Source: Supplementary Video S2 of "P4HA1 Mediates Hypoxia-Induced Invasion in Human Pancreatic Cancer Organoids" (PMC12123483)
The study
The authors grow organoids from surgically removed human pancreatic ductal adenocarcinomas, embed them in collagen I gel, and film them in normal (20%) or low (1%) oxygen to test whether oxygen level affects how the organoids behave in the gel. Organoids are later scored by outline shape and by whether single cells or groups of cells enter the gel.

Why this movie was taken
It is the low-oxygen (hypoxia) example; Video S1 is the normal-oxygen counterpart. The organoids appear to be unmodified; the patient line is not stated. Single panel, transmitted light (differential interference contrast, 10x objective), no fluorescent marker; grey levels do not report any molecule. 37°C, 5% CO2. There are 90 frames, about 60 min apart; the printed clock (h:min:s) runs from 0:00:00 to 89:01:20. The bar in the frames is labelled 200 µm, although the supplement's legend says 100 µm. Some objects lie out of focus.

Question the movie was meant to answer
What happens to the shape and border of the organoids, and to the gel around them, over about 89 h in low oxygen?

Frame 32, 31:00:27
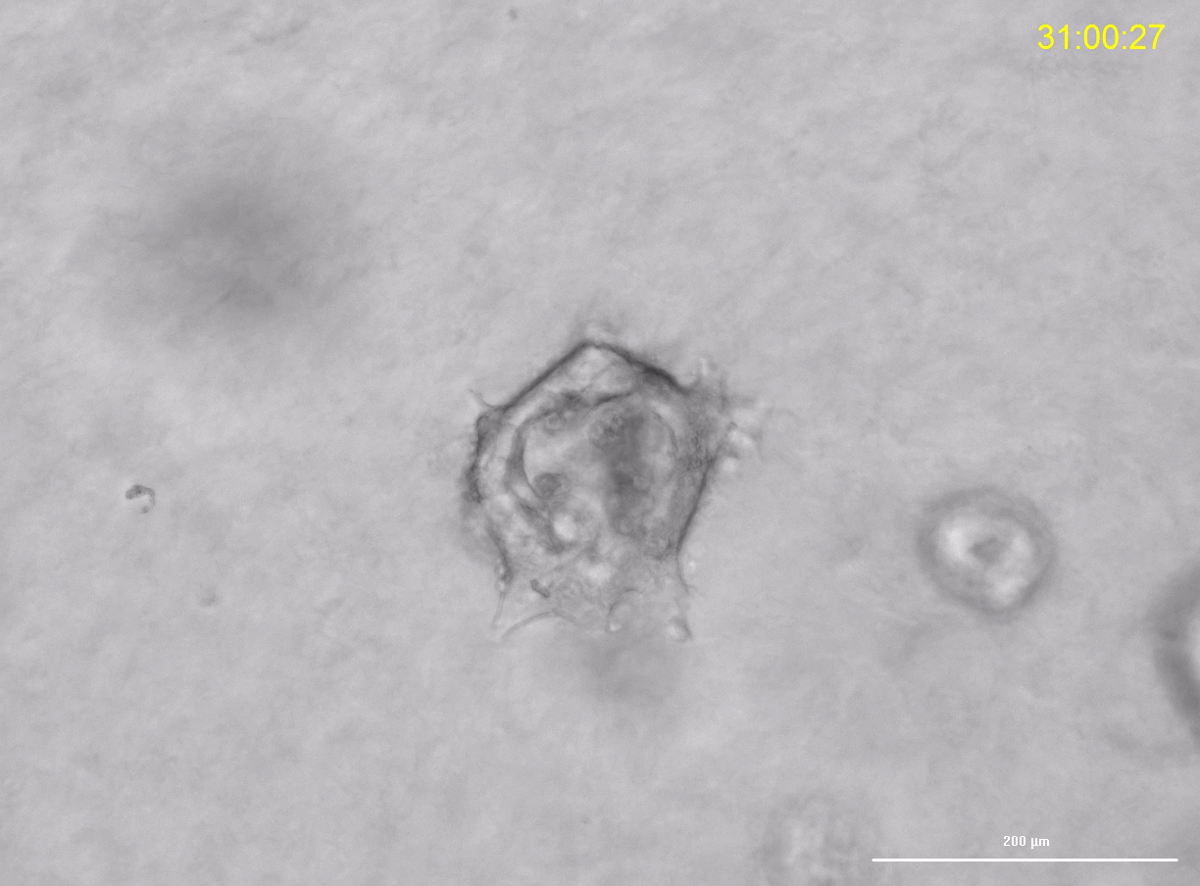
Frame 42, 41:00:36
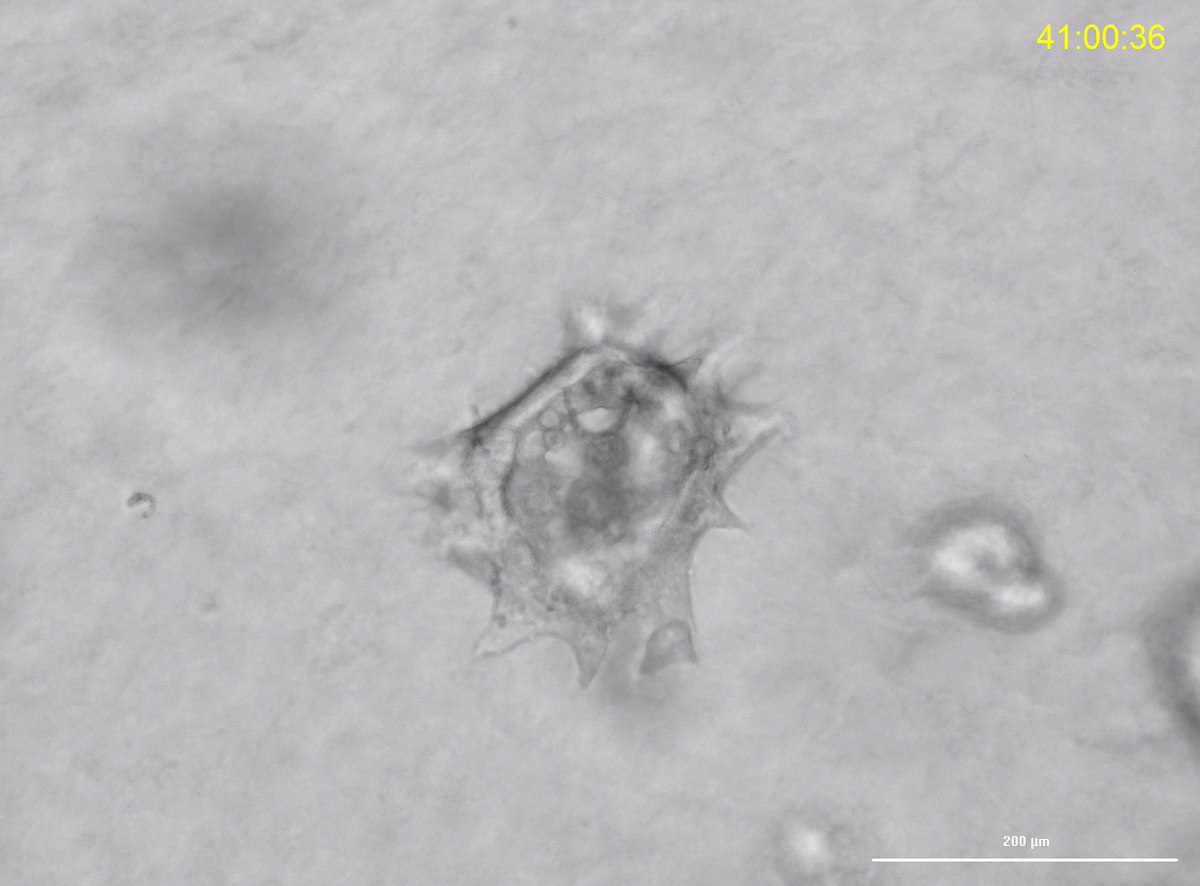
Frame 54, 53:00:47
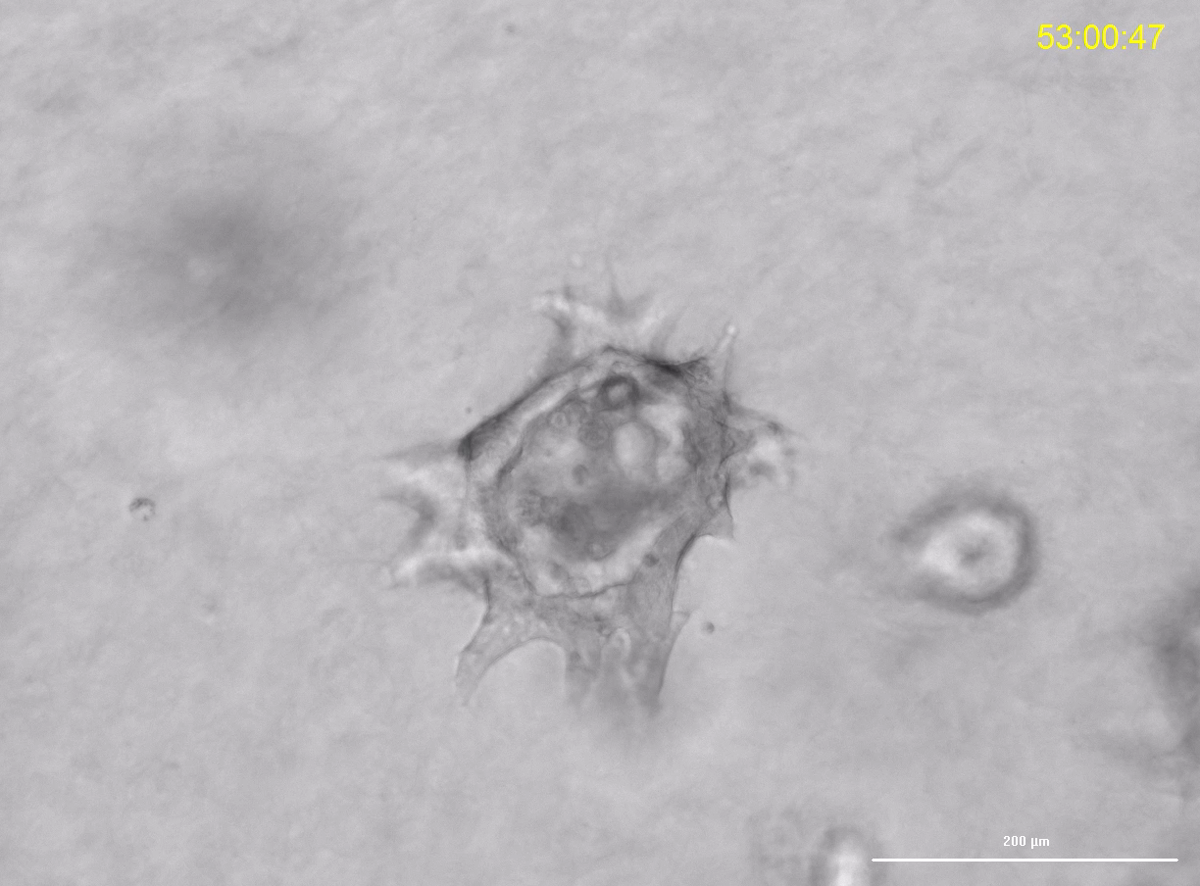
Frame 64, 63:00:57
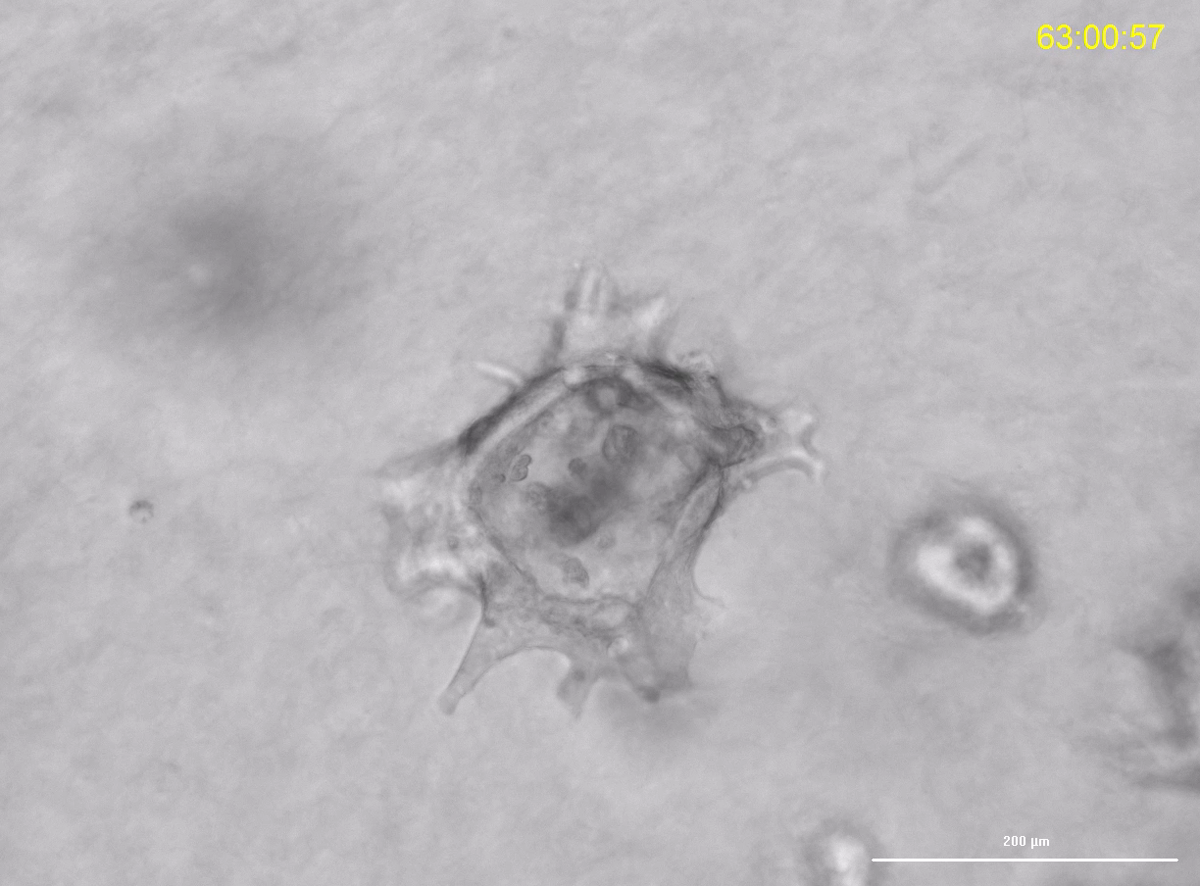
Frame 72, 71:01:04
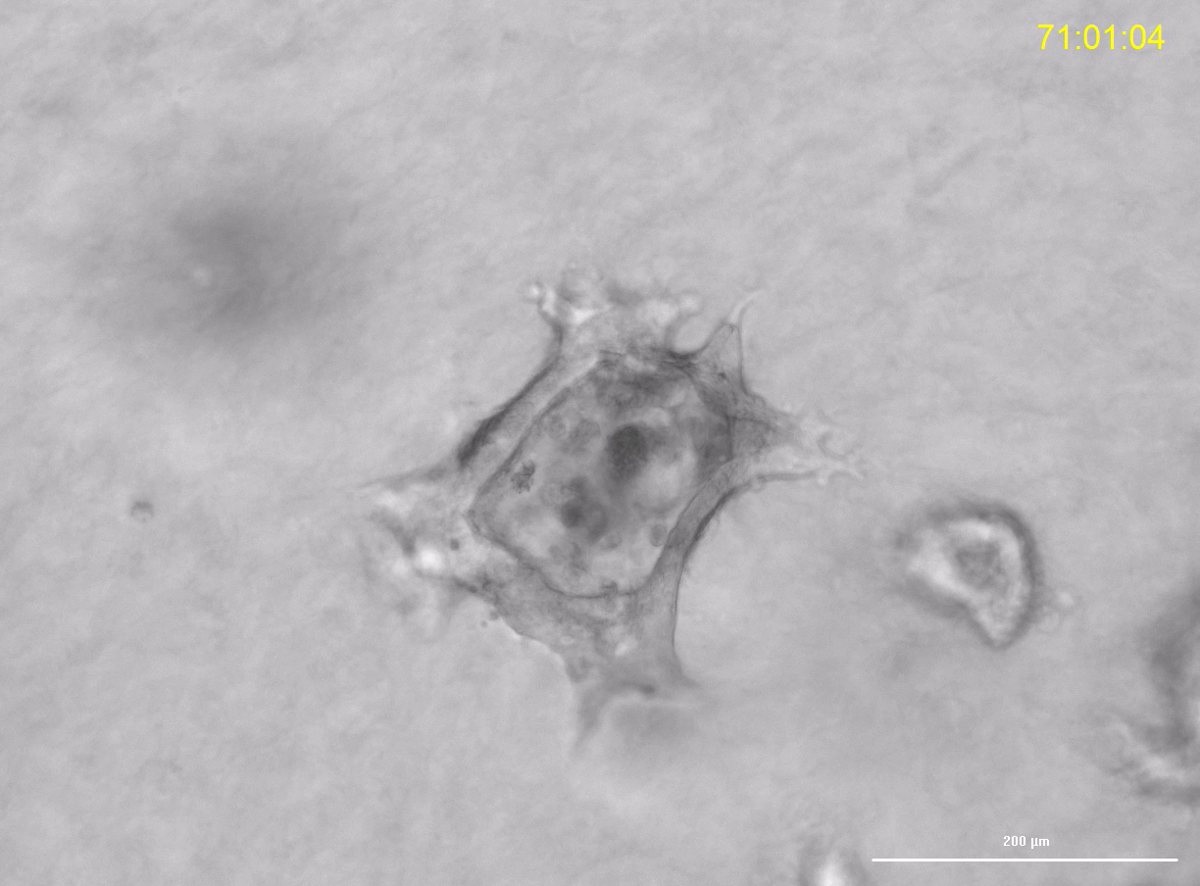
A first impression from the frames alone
The lumen re-expands during collective invasion, after shrinking when protrusions first appeared. Seen: the lumen is wide near 5 h, narrows to its smallest around 25-33 h as protrusions start, then widens through 38, 53, 63 and 71 h to about its early peak. Its inner border becomes sharp and the lateral wall thins while multicellular strands advance. By eye on the printed bar it goes from about 145 to 100 and back to about 150 µm. The notes report persistence but not this recovery. Known: pancreatic duct organoids can inflate by ion and fluid secretion. Inference: the wall may reseal and resume secretion while its outer cells invade, or strands pulling outward may stretch the lumen open. Either would couple lumen mechanics to invasion rather than trading one for the other.

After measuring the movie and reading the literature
Tumour organoid's cavity deflates, then reopens while invading
In one filmed hollow pancreatic-tumour organoid the inner cavity shrinks as arms first enter the gel, then reopens to nearly its earlier width while the arms keep growing. This resembles the deflate-and-refill behaviour already known for hollow organoids, but its cause was not tested.

What decides the cause was not measured: there is no 3D volume, dye or inhibitor in these movies. What is confirmed is the observation, in one organoid and in one optical plane.

The organoid begins as a hollow ball, inflates for a few hours, deflates, then reopens its cavity while multicellular arms push into collagen. Lumen diameter goes from 133 µm to 151 at 3 h, 92 at 27 h and 143 at 71 h. Area recovers 2.4-fold, to about 90% of its peak, and slips again by the last frame.

The early narrowing looks like real deflation. The outer edge steps inward between frames 7 and 8 and the inner wall is left folded. Estimated wall volume is about level from frame 6 to 24, but not earlier or later, so this check does not cover the minimum or the recovery. About 70% of the recovery falls while a gel speck keeps its focus; the last 10 µm or so is less certain.

Among five other movies, two clearly lose and regain lumen (S4, measured; S5, by eye), one does so partly (S1), and two do not: S3 expands, S8 collapses without recovery despite protrusions. So it is neither universal nor tied to low oxygen, on one organoid each.

I favour leak and refilling over arms pulling the lumen open, at about 60 to 27. S4 falls and refills about four times with few arms, and S8 has protrusions without recovery. Against this, the main organoid narrows and recovers slowly after its one abrupt step, most S4 falls are not abrupt, and the late lumen is polygonal with corners aimed at arms. The medium contains cholera toxin, which raises cAMP and can open CFTR, so secretion may be driven by the medium; that is inference.

The passages and figures I opened (Figs 1 and 4, Supplementary Fig. S1) score only the outer outline and invasive fraction, and show open lumens at endpoints. Fig. 5 and Supplementary Fig. S4 could not be opened. The nearest known work reports inflation, sudden collapse and re-expansion in pancreas and cholangiocarcinoma organoids; fluid-driven lumens are known in mouse PDAC organoids in collagen. What is left as new is an existing lumen regained during invasion: a new case of a known kind.

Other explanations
1. Traction: arms stretch the lumen open (about 27% as main cause; likely a contributor). For: by f72 the lumen is polygonal with corners toward arms, aspect ratio 1.35 versus 1.10 at f4. Against: S8 has protrusions but its lumen keeps shrinking; S4 refills repeatedly with few arms. The short axis also grows 45%, but arms pull in many directions, so this does not separate the two.
2. Focal-plane shift (about 10% as main cause). For: the gel drifts about 39 px in y and the speck blurs after f53. Against: stable focus over about 70% of the recovery; a pure shift from f6 predicts an outer diameter near 160 µm at f16, measured 170 (my arithmetic). That margin is small and the outline includes a halo. The organoid itself could move in z independently of the speck.
3. Cell death or shedding hollowing the lumen (about 3%). For: dark rounded bodies accumulate in the lumen. Against: they occupy the space rather than create it.
4. A low-oxygen effect: not supported by single examples. S5 and partly S1 do it in normal oxygen; S3 in low oxygen does not.

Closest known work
Nearest, passages read: PMC7903752. Pancreas and cholangiocarcinoma organoids show 'size oscillation': inflate, suddenly collapse to about initial size, expand again; modelled as osmotic inflow, rupture and deflation, more frequent below 400 µm. Same: hollow epithelium, loss and regain, size range. Differs: the passages do not describe invasion. Left as new: loss and slow regain of an existing lumen while arms invade collagen I.
PMC11269295 (passages read): mouse PDAC organoids in collagen form lumens by fluid intake (ouabain-sensitive nucleation, dextran uptake) and by cell death; swelling medians 719-792 µm2/day; transient microlumens deflate; myosin drugs did not collapse lumens. Same: PDAC, collagen, fluid-driven lumens. Differs: new lumens in mouse branched organoids.
PMC9445099 (passages read): mouse PDAC organoids invade, thicken, then form a lumen. Differs in sequence.
Abstract or opening only: PMC12807866 (permeability and pressure set lumen shape), PMC8867140 (pressure drives burst-like motion), PMC10104894 (same assay type, transcriptomics).

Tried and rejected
Focal drift as the whole explanation: unlikely for about 70% of the recovery (stable speck f25-f53); left open after f53 and for organoid movement independent of the speck. Wall-volume conservation was tried as a focus test: holds for f6-f24 but not f1-f4 (1.47 to 1.93e6 µm3), f28 (2.55e6) or the recovery (up to 4.66e6 at f72, arms inflate it). My first reading of S4 as drops of 'an hour or two' with refills of 6-10 h was too strong: only the first large drop is that fast; others take about 3-4 h, refills about 4-8 h. The S4 tracker jumps between outer wall and inner edge early, and a single 71 h peak may be a tracking error, so only swings after about 36 h, also seen in a check, are used. The colour change begins by f7, one frame before the f7-f8 step; a disturbance near then cannot be excluded. One automated outline run gave no output and was redone. Low oxygen as the necessary cause is contradicted by S5.

